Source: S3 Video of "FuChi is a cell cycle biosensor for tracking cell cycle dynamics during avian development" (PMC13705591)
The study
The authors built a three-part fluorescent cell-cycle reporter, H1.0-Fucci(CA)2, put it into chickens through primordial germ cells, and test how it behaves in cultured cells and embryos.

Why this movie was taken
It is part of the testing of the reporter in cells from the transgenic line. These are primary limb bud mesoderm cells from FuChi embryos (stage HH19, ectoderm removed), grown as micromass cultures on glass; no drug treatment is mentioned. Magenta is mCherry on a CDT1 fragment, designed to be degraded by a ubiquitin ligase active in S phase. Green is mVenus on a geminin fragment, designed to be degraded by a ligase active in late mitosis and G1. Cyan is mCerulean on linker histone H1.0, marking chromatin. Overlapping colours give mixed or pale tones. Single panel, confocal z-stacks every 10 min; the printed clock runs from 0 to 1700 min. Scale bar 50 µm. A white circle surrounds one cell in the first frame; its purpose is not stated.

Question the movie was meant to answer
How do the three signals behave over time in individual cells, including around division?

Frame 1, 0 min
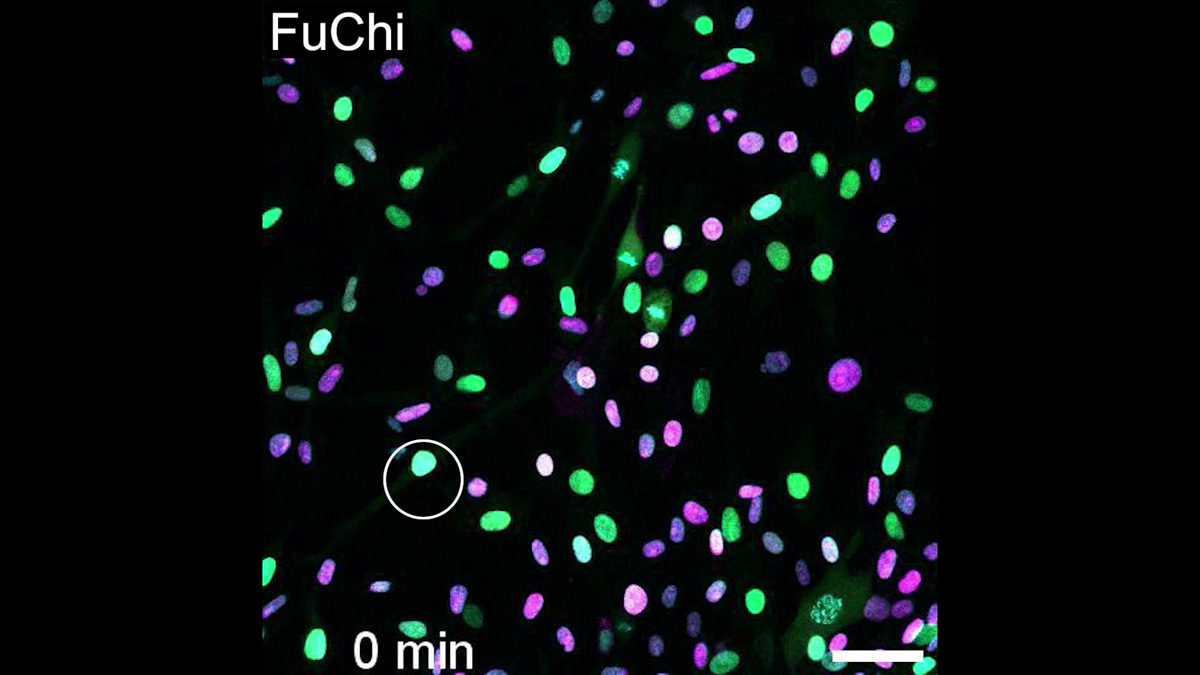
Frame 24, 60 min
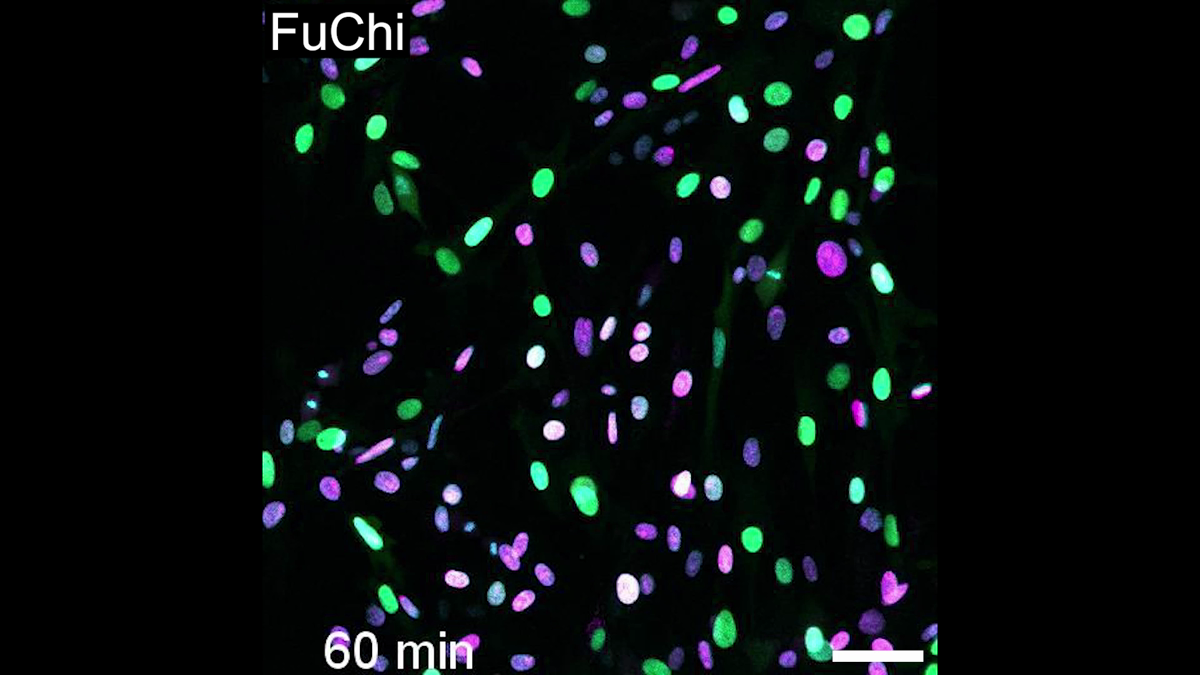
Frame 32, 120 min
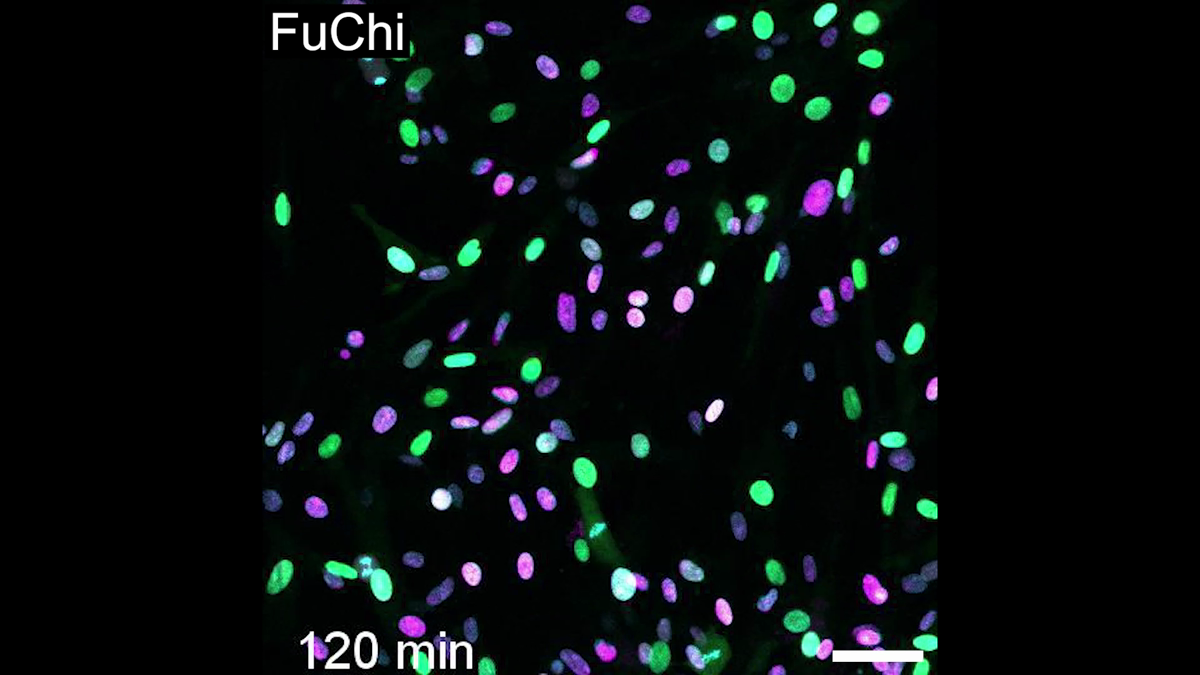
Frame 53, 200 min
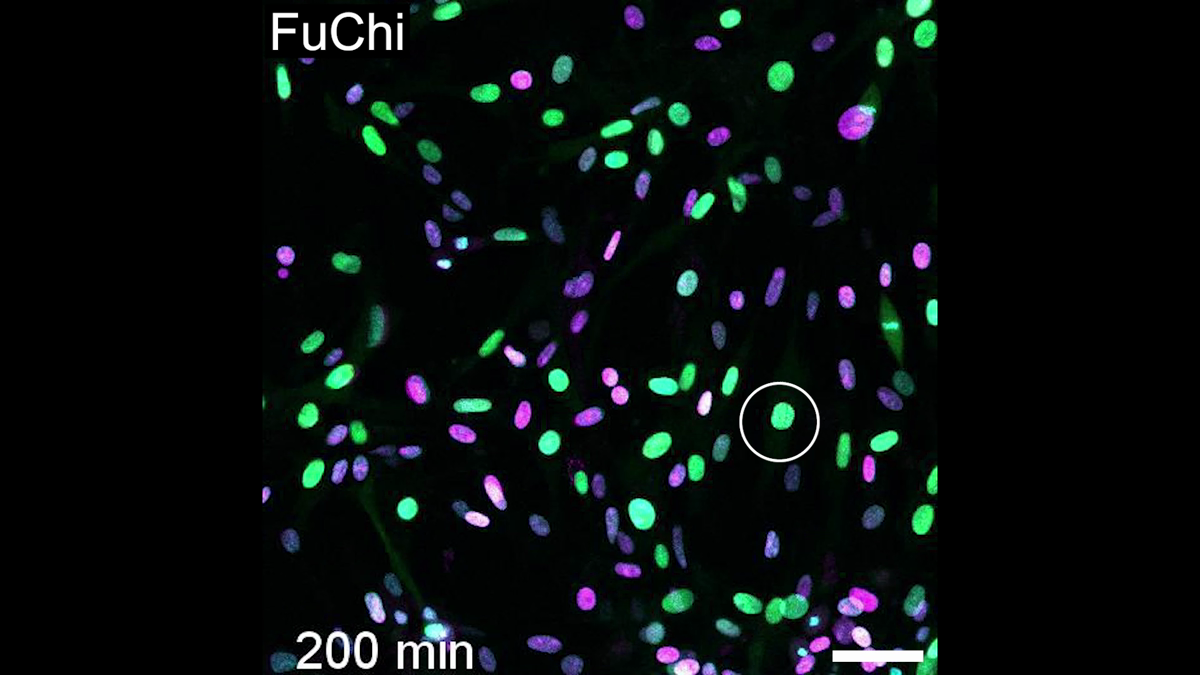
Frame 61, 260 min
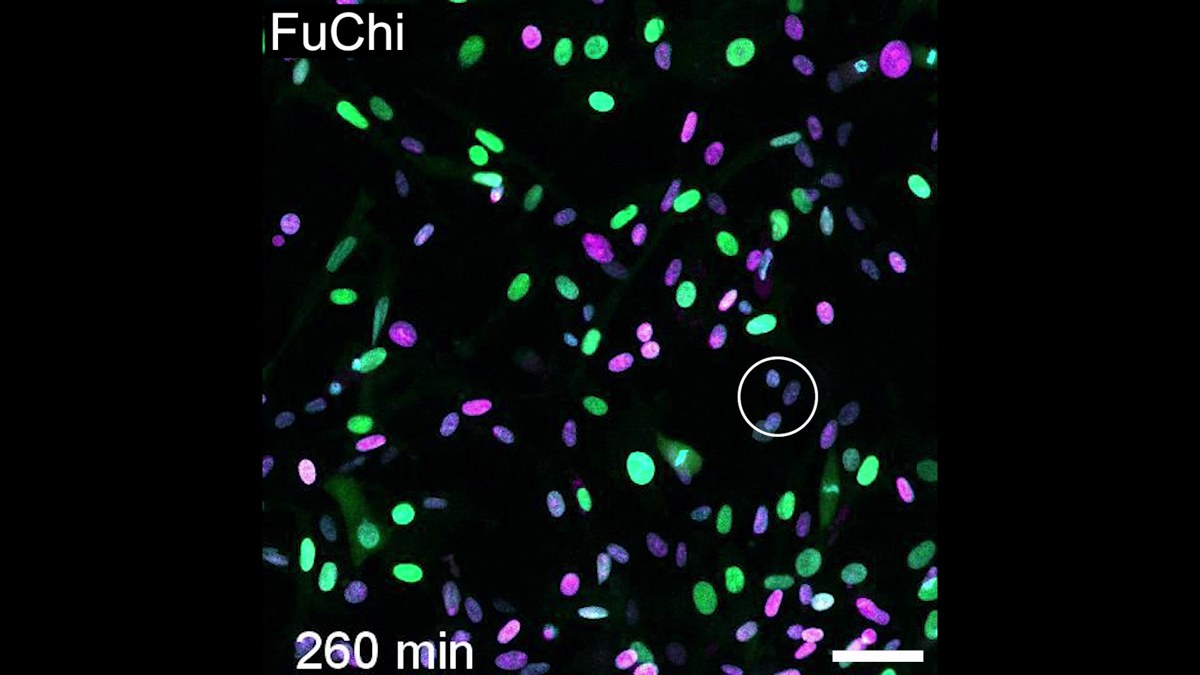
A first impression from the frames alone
One lineage may be traceable from S-phase entry through division to a daughter's next S-phase entry. My summary said no cell could be followed from one division to the next. Re-reading the sheets weakens that. Seen: a large pale CDT1- and H1.0-rich nucleus at 0-90 min loses CDT1 by 120, stays large and geminin-rich in nearly the same place to 530, and is probably the large cell at metaphase at 580 with two H1.0 masses at 600. At 660 a large, lobed CDT1- and H1.0-positive nucleus lies about where one daughter was. A similar nucleus can be picked out in every later sheet to 1490, looks mostly H1.0-positive at 1560, and is apparently geminin-positive at 1600. Inference: if the links hold, S/G2 lasted about 8 h and the daughter's CDT1-positive phase about 15 h. That is one cycle of roughly 24 h, with G1 as the long, variable part. The lobed shape could record imperfect segregation. Gaps between sheets and crowding make the 530-580, 600-660 and 1490-1560 links the weak ones.

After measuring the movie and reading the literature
One large cell lineage traced over a cycle
One unusually large chicken limb cell can be followed from the apparent start of DNA copying, through division, to one daughter apparently starting to copy DNA about 24 hours later, while the other daughter had still not started when the movie ended.

What could not be tested comes first. The movie has no label for DNA content or DNA synthesis, and reliable timing for ordinary cells in this culture could not be obtained. What follows is one lineage of one.

The first reader suspected that a single family of cells could be followed from one replication start to the next, but feared that three gaps between stills hid a change of identity. The intermediate frames close all three. The mother, a large pale nucleus in the lower left, loses CDT1 signal from about 110 minutes, stays geminin-positive, and is the cell whose envelope breaks down at 570. Its chromosomes have separated at 600.

The right-hand mass becomes the lobed nucleus by 620 and can be followed to the end. CDT1 collapses from 1560 while geminin rises, and the nucleus is green at 1700. Reading these switches as S-phase entry gives about 8 hours to division, 16 hours to the daughter's switch, and 24 hours in all.

The other daughter becomes a long oval nucleus near the left edge. Where green neighbours cross it, single-step frames show two separate nuclei, and its whole-nucleus green signal stays flat to 1700. It shrinks and bends after 1580, so 980 minutes is the secure lower bound and 1100 the likely one. Long G1 cannot be told from quiescence.

Several results argue against a wider claim. This cell is an outlier: its G1 area is about twice the median, a size reached by only 36 of 964 G1-coloured detections, this family included. Extra chromosome sets would explain it but were not measured. The one comparable interval found automatically, unverified, was only 320 minutes. Geminin led CDT1 loss here by about 50 minutes, but across 16 automatic entries the median lag was zero. In the DF1 movie, two sisters switched together after about four hours. The lobed outline is weak evidence of faulty segregation, because the newborn daughters match within about 5% in area and histone signal, though small errors would be missed.

The source paper tracked 20 micromass cells over a cycle with normalised time and shows two-cycle DF1 montages; its main Figure 3 could not be viewed. The nearest paper already documents long, variable G1 and imperfect agreement between sisters. What is left is a well-traced single example in an unusual cell. The observation is sound; the general reading is not established.

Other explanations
1. Mistaken identity: below 5% for mother and lobed daughter; about 5% for the sister to 1580 min and 15% after it, where its area drops.

2. Lobed shape records gross missegregation: about 10%. Against: near-equal daughter area and H1.0 at 620 min, no lagging mass at 590-610. For: the lobed shape lasts for many hours. Small errors or bridges between frames, and single-chromosome losses, were not testable.

3. The pale mother at 0-90 min was in G2 and re-replicated: about 10%. For: red and green both high, display clipped. Against: green still climbing 158 to 250 over 0-90 min, and similar G1 size before and after.

4. The sister is quiescent rather than in long G1: about 40%, undecidable here.

5. Scaling, bleaching or focus causing the switch: below 5%; H1.0 stays 47-65 while CDT1 collapses.

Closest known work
Nearest: PMC5364389 (opened). RPE1 cells; sister G1 lengths correlate only moderately (R=0.53) and 21% (47/219) of G1 cells arrest with G1 over 600 min with high p21. Same: long, variable post-mitotic G1 and imperfect sister agreement. Different: human line, many cells, mechanism shown. Left as new here: one chick limb mesoderm example, in an enlarged lineage.

PMC13705591 (opened): same reporter and culture, 20 cells over a cycle; differs in normalised time and no sister pairs in the passages read.

PMC4256085 (opened): Fucci in zebrafish notochord, stochastic G1/S.

PMC554097 (opened): primary human fibroblasts; tetraploidy and size alone do not arrest G1. Compatible with the lobed cell's eventual switch.

PMC11219882 (opened): PIP-reporter phase lengths in 284 human intestinal cells.

PMC6143340 (opened): chick wing-bud G1 fraction about 58-69% by flow cytometry; no single-cell timing.

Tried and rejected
Automatic tracking lost the mother (27 of 49 points) and jumped off the sister; hand waypoints from crops were used instead.

Whole-field linking: 17 S entries, 49 mitosis-type drops, 3 S-to-M intervals (170, 260, 560 min) and 1 M-to-S interval (320 min). The 260-min one lies on a track that overlaps the sister's position. The 320-min G1, if real, is much shorter than 16 h and speaks against this lineage being typical. Naive occupancy durations (103 h and 25 h) are absurd, so no population value is claimed.

Geminin-before-CDT1 order as a rule: not supported, median lag 0 over 16 entries.

Sister CDT1 dip 139 to 56 at 640-680 min without geminin rise: CDT1 recovered, so not read as S entry; cause untested.

Possible late geminin rise in the sister: not supported by whole-nucleus values.

A check stopped at a missing time point and was rerun as a check.

